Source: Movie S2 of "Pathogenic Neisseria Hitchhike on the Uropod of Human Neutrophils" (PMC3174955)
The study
The authors mix pathogenic Neisseria with neutrophils (PMNs) freshly isolated from human blood. They use live imaging and electron microscopy to study how the two interact, and what type IV pili (thin surface fibres) contribute.

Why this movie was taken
To make pili visible on live bacteria in the presence of live PMNs. Wild-type, piliated N. meningitidis FAM20 were stained alive with DyLight 488 NHS ester, which labels bacterial proteins, including pili; no PMN stain is mentioned. PMNs had settled on poly-D-lysine-coated glass for 30 min before bacteria were added. Single greyscale panel, TIRF (only fluorescence very close to the glass is excited), 100x oil objective (N/A 1.46). Time after adding bacteria is not given for this movie. The printed clock runs from 0 to 150 ms over 121 frames; the caption says 80 Hz, which would make about 1.5 s, so the true time scale is unsure. No scale bar.

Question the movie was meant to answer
Where are labelled bacteria and pili relative to the PMN, is there any contact between pili and the cell, and do they move during the recording?

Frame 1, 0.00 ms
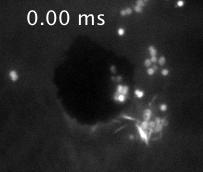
A human neutrophil, spread on glass, is meeting living meningococci that carry type IV pili, thin pilin polymers that the bacteria extend and retract to attach, clump and pull themselves along. Neutrophils normally capture such bacteria and engulf them over minutes; this far shorter recording asks whether pili touch the cell and move. In other work on the same strain, stain and glass coating, free bacteria crawl at about 1.5 µm per second, and gonococcal pili retract at about 1.2 µm per second (PMC4449605). A steady pull would thus cover one to two bacterial widths in 1.5 s, but only about a fifth of a width in 150 ms.

The neutrophil is unstained and appears as a dark footprint, probably because its close adhesion excludes the faintly fluorescent background from the glass. The labelled cocci, many in pairs or small clusters, gather mostly along one side of it. A tight cluster and a few dimmer cocci lie within the footprint, so they may be beneath the cell or inside it near its base; the image cannot separate these.

Just outside the same side, a microcolony carries straight, bright filaments, most likely bundled pili, since single fibres are only nanometres wide. One bundle points toward the neutrophil and its tip reaches about the cell margin, where contact is plausible but unproven. Faint labelled streaks also follow the nearby edge and could be pili or shed bacterial protein. One frame cannot show movement.

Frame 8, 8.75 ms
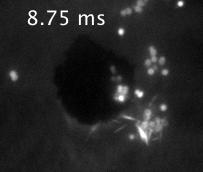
The free pili appear to be waving passively, while most bacteria and the neutrophil stay put. At the neutrophil's lower margin, the short smear seen at first shows at times as a thin, straight fibre slanting away from the cell. It is clearest one frame before the current one and already fainter now. This coming and going suggests a loosely held fibre swinging thermally in and out of the thin lit layer, rather than growing or retracting. Its shape makes a pilus bundle more likely than shed protein there, though what anchors it is unclear.

A lone coccus beside the microcolony brightens and dims repeatedly, probably bobbing near the glass on a weak tether. The fine filaments on the microcolony's outer side show no shape change beyond the image noise, so those pili are held more firmly or are too dim to follow.

The thick bundle reaching the cell margin holds its position, consistent with a fixed tip or simple stiffness. No pull is visible, but even at 80 Hz this interval is about 90 ms, enough for only about 0.1 µm of retraction.

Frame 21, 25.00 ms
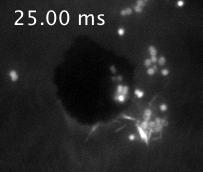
The pili and loosely held bacteria keep fluctuating thermally around fixed attachments, with no net pull toward the neutrophil. The fibre at the cell's lower margin fades, then reappears along almost the same slanting line, and its outer part is clear again now. Beneath this flicker its cell-side part brightens, while firmly attached cocci slowly fade, so the fibre is probably settling closer to the glass. Whenever its far end can be seen, it lies about the same distance from the margin. That supports an anchored fibre tilting in and out of the lit layer; growth or retraction would be expected to shift its length progressively.

The lone coccus beside the microcolony brightens, dims sharply just before this frame, then brightens again. It also rocks sideways by up to roughly 0.2 µm, mostly along one line toward and away from the neutrophil side, and returns each time. Since TIRF excitation typically falls off over about 100 nm, small height changes could explain the dimming. At 80 Hz, a free coccus would probably have drifted further, so a tether, perhaps a pilus, remains likely.

The thick bundles, the one reaching the cell margin, and the cocci within the footprint hold their places. Contact there remains plausible but untested by movement.

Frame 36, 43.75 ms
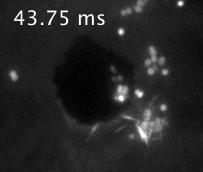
The fibre at the neutrophil's lower margin is the part of the system that changes: it brightens further and its outer part swings toward the microcolony, while its cell-side end stays at the margin. Its visible length hardly alters, so this looks like a bundle pivoting about a hold near the cell and lying closer to the glass, not one being extended or pulled in. The fixed inner end makes attachment to the cell more plausible, though the fibre could instead be held by the adjacent glass. A shorter fibre between it and the microcolony persists without moving, with no visible bacterium at either end; it may be a shed pilus bundle or one whose connection lies above the lit layer.

The lone coccus beside the microcolony dims, partly recovers, then dims again late in the interval, while its sideways rocking remains within a fraction of its width. That fits repeated excursions away from the glass on a short tether better than detachment or capture.

At 80 Hz about 190 ms passed, enough for roughly 0.2 µm of retraction, a fraction of a coccus's width. The thick bundles and clustered cocci show no such steady shift, so pulling at full speed is unlikely there, but a slow or stalled pull could still escape notice.

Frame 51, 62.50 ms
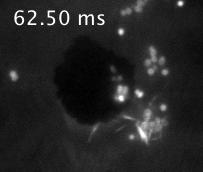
The lone coccus beside the microcolony makes its largest excursion yet and then returns, so it is probably held by a flexible tether rather than leaving or being captured. It fades almost to nothing soon after the previous frame, stays essentially out of the lit layer for several frames, then reappears at nearly the same spot and is bright again now. Loss of nearly all its signal implies a lift of perhaps a few hundred nanometres. At 80 Hz a free coccus would probably have wandered about half its width sideways; if the printed clock is right, the case for a tether is weaker.

The fibre at the neutrophil's lower margin now looks slightly bent, its outer part turned while its cell-side end stays put. That suggests a flexible bundle held near the cell, with its outer end free, though glass could still be the anchor.

The thick bundles, clustered cocci and neutrophil show no net movement, so there is still no sign of a pull.

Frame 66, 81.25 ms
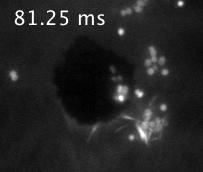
The tethered bacteria and pili stay near their attachments, and this is the quietest interval so far. The lone coccus beside the microcolony remains lit apart from one brief partial dimming, with none of its earlier deep fading. Either its tether holds it closer to the glass for now or it simply made no large excursion. A firmer attachment would need a longer quiet spell to be convincing.

The fibre at the neutrophil's lower margin stays bright and stays turned toward the microcolony, with its cell-side end at the margin and no progressive shortening. A freely swinging fibre would be expected to wander back, so something is probably steadying its outer part in this position, perhaps a weak hold on the glass. Its middle moves slightly into line with the turned outer part, so the bundle looks straighter than before.

The fine filaments on the microcolony's outer side keep their angular outline, and the nearby cocci stay put. The thick bundle still reaches the cell margin without visible sliding or shortening, so contact remains plausible, but active pulling remains unsupported.

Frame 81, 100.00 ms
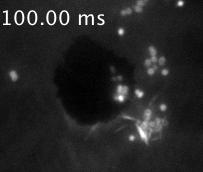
The fibre at the neutrophil's lower margin suddenly lets go of the position it had held. Within about three frames (85.00 to 87.50 ms by the clock) it swings back to its original line, away from the microcolony, and loses about a third of its brightness, while its cell-side end remains at the margin. A steadying hold on its outer part has probably slipped, leaving it tilted a little out of the lit layer. Its length is unchanged after the swing, which argues against retraction, though its outer part is faint by now.

A single coccus between the microcolony and the looser group of cocci, motionless until now, shifts abruptly toward the neutrophil side near the end of the interval, by roughly 0.05 µm over three or four frames. Other attached cocci do not shift, so the stage did not move. At 80 Hz this is about 1 µm per second, close to pilus retraction speed in other work (PMC4449605), so a short pull is possible. A slipping tether or a slight roll would look similar, and by the printed clock it would be too fast for retraction.

Within the footprint, the uppermost dim cocci fade slightly. The lone coccus beside the microcolony dims early, recovers, dims again and ends bright, so the last quiet interval was not firmer attachment. The isolated pair on the neutrophil's opposite side stays still and lit, which argues against uneven illumination. The thick bundle still reaches the cell margin without sliding.

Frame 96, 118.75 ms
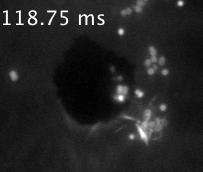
Two neighbouring dim cocci within the neutrophil's footprint begin to change in opposite directions: one loses about a third of its signal while the other brightens slightly. Bleaching cannot explain a gain, so they are probably moving vertically, one away from the glass and the other toward it. They lie about one bacterial width apart, so a diplococcus slowly tipping beneath or inside the cell would explain both. The change is smooth, unlike the flicker of the tethered coccus outside, as expected of bacteria held by the cell.

The fibre at the lower margin, now back on its original line, shows its full slanting length again early on, then is short and faint by now. A retracting pilus would be unlikely to regrow and shorten this fast, so tilting in and out of the lit layer remains the better reading.

The single coccus that had just shifted toward the neutrophil side stays at its new position, so that move was not a brief wobble. The lone coccus beside the microcolony dims, recovers, dims and brightens again, still apparently tethered. The microcolony's outer filaments keep their shape, and the thick bundle reaching the cell margin neither slides nor shortens visibly, so contact stays plausible and pulling there unsupported.

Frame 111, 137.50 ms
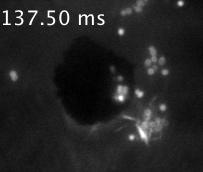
The opposite changes in the two neighbouring dim cocci within the footprint continue: one sinks to about half its former signal while the other gains about a fifth, although firmly attached bacteria elsewhere fade slightly. For TIRF these are height changes of only some tens of nanometres, consistent with a pair slowly tipping beneath or inside the neutrophil. This need not be an engulfment step, since the membrane is unlabelled.

The fibre at the neutrophil's lower margin shows its full length along its usual slanting line early in the interval and more faintly later, then ends short and faint again, with its cell-side end still at the margin. Another such cycle favours an anchored bundle tilting in and out of the lit layer over growth and retraction.

The single coccus that shifted earlier creeps a little further toward the neutrophil side, by about 0.02 µm, and its outline broadens slightly, so it may be rolling or settling against the glass rather than being drawn steadily. The lone coccus beside the microcolony dims briefly, then stays bright, a spell too short to show firmer attachment. The microcolony's outer filaments do not visibly change shape. The thick bundle still reaches the cell margin without visible sliding or shortening: its contact with the neutrophil is plausible, but neither binding nor force is shown.

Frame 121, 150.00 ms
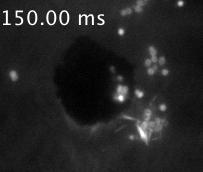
The recording ends with the bacteria and pili still fluctuating around fixed attachments, and the neutrophil's footprint unchanged. The lone coccus beside the microcolony stays mostly lit at first, fades sharply late in the interval, and is only partly recovered at the end, in the same place. Its last quiet spell was therefore not firmer attachment. The isolated pair on the neutrophil's far side stays lit and still, so the fading is specific to the loosely held coccus, probably lifting on a flexible tether.

The fibre at the neutrophil's lower margin extends faintly along its usual line just before the end, then looks short again, as expected of an anchored bundle tilting in the lit layer. The two neighbouring dim cocci within the footprint hold their new levels, one bright and one almost gone, so their slow change has paused.

The thick bundle still reaches the cell margin without sliding or shortening. Overall, the movie supports pili lying at the neutrophil's edge, one of them clearly moving, mostly by passive pivoting. The one abrupt bacterial shift, by the single coccus outside the cell, could be a short pull but was tiny and not repeated. Binding to the cell remains plausible but unproven, and slow or later retraction, or engulfment over minutes, cannot be excluded.

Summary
Meningococci use type IV pili to attach, clump and, by retracting them, pull; neutrophils capture and engulf bacteria. Here most labelled cocci lie along one side of a neutrophil, seen as a dark footprint where it probably excludes fluorescent background. A cluster and a few dim cocci lie within the footprint, beneath the cell or inside it near its base. Next to it, a microcolony carries straight filaments, probably pilus bundles, and one reaches the cell margin throughout (0–150 ms by the clock, about 1.5 s at 80 Hz).

Most motion looks passive. A fibre at the neutrophil's lower margin flickers in length, as an anchored bundle tilting through the lit layer would. From 25 to 50 ms it also brightens and swings toward the microcolony, stays there until about 85 ms, then snaps back and dims within about three frames. A lone coccus beside the microcolony fades, rocks by up to about 0.2 µm and returns, nearly vanishing after 43.75 ms, so it is probably tethered. No bacterium crawls: the same strain, free on the same glass coating, moves about 1.5 µm per second (PMC4449605). No engulfment step appears.

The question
The movie answers partly. Location is clear: bacteria lie mostly along one side of the neutrophil and some within its footprint, and pilus bundles lie at its margin (0.00 ms onward). Movement is clear for one pilus bundle: compare the lower-margin fibre at 0.00, 62.50, 87.50 and 118.75 ms. The thick bundle and the microcolony's fine outer filaments show no movement above the noise.

Contact is plausible but unproven. The thick bundle's tip and the fibre's inner end stay at the margin, yet the membrane is unlabelled and the glass could hold either. No pilus is seen to retract onto a bacterium, and the uncertain clock and missing scale bar limit any speed estimate.

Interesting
1. Two adjacent dim cocci within the footprint change in opposite directions from about 90 to 135 ms: one falls to about half its signal or less, the other brightens. Bleaching cannot explain the gain; a diplococcus tipping by tens of nanometres beneath or inside the cell could. Change high confidence, cause low; alternate TIRF with epifluorescence and stain extracellular bacteria with antibody.

2. A single coccus between the microcolony and the looser group of cocci, still until then, shifts about 0.05 µm toward the neutrophil side just before 100 ms, then creeps slightly further. At 80 Hz the speed is near that of pilus retraction, but tether slip or rolling is equally possible. Shift moderate to high confidence, pull low; repeat with a retraction-deficient mutant and a verified clock.

3. The lower-margin fibre, and a shorter one nearby, have no visible bacterium at either end. They may be shed pili able to bind neutrophils independently. The fibre's long hold and sudden release suggest a weak attachment of its outer part, probably to glass. Moderate confidence that they are pilus bundles, low that they are shed; label pilin and the neutrophil membrane, then add purified pili.

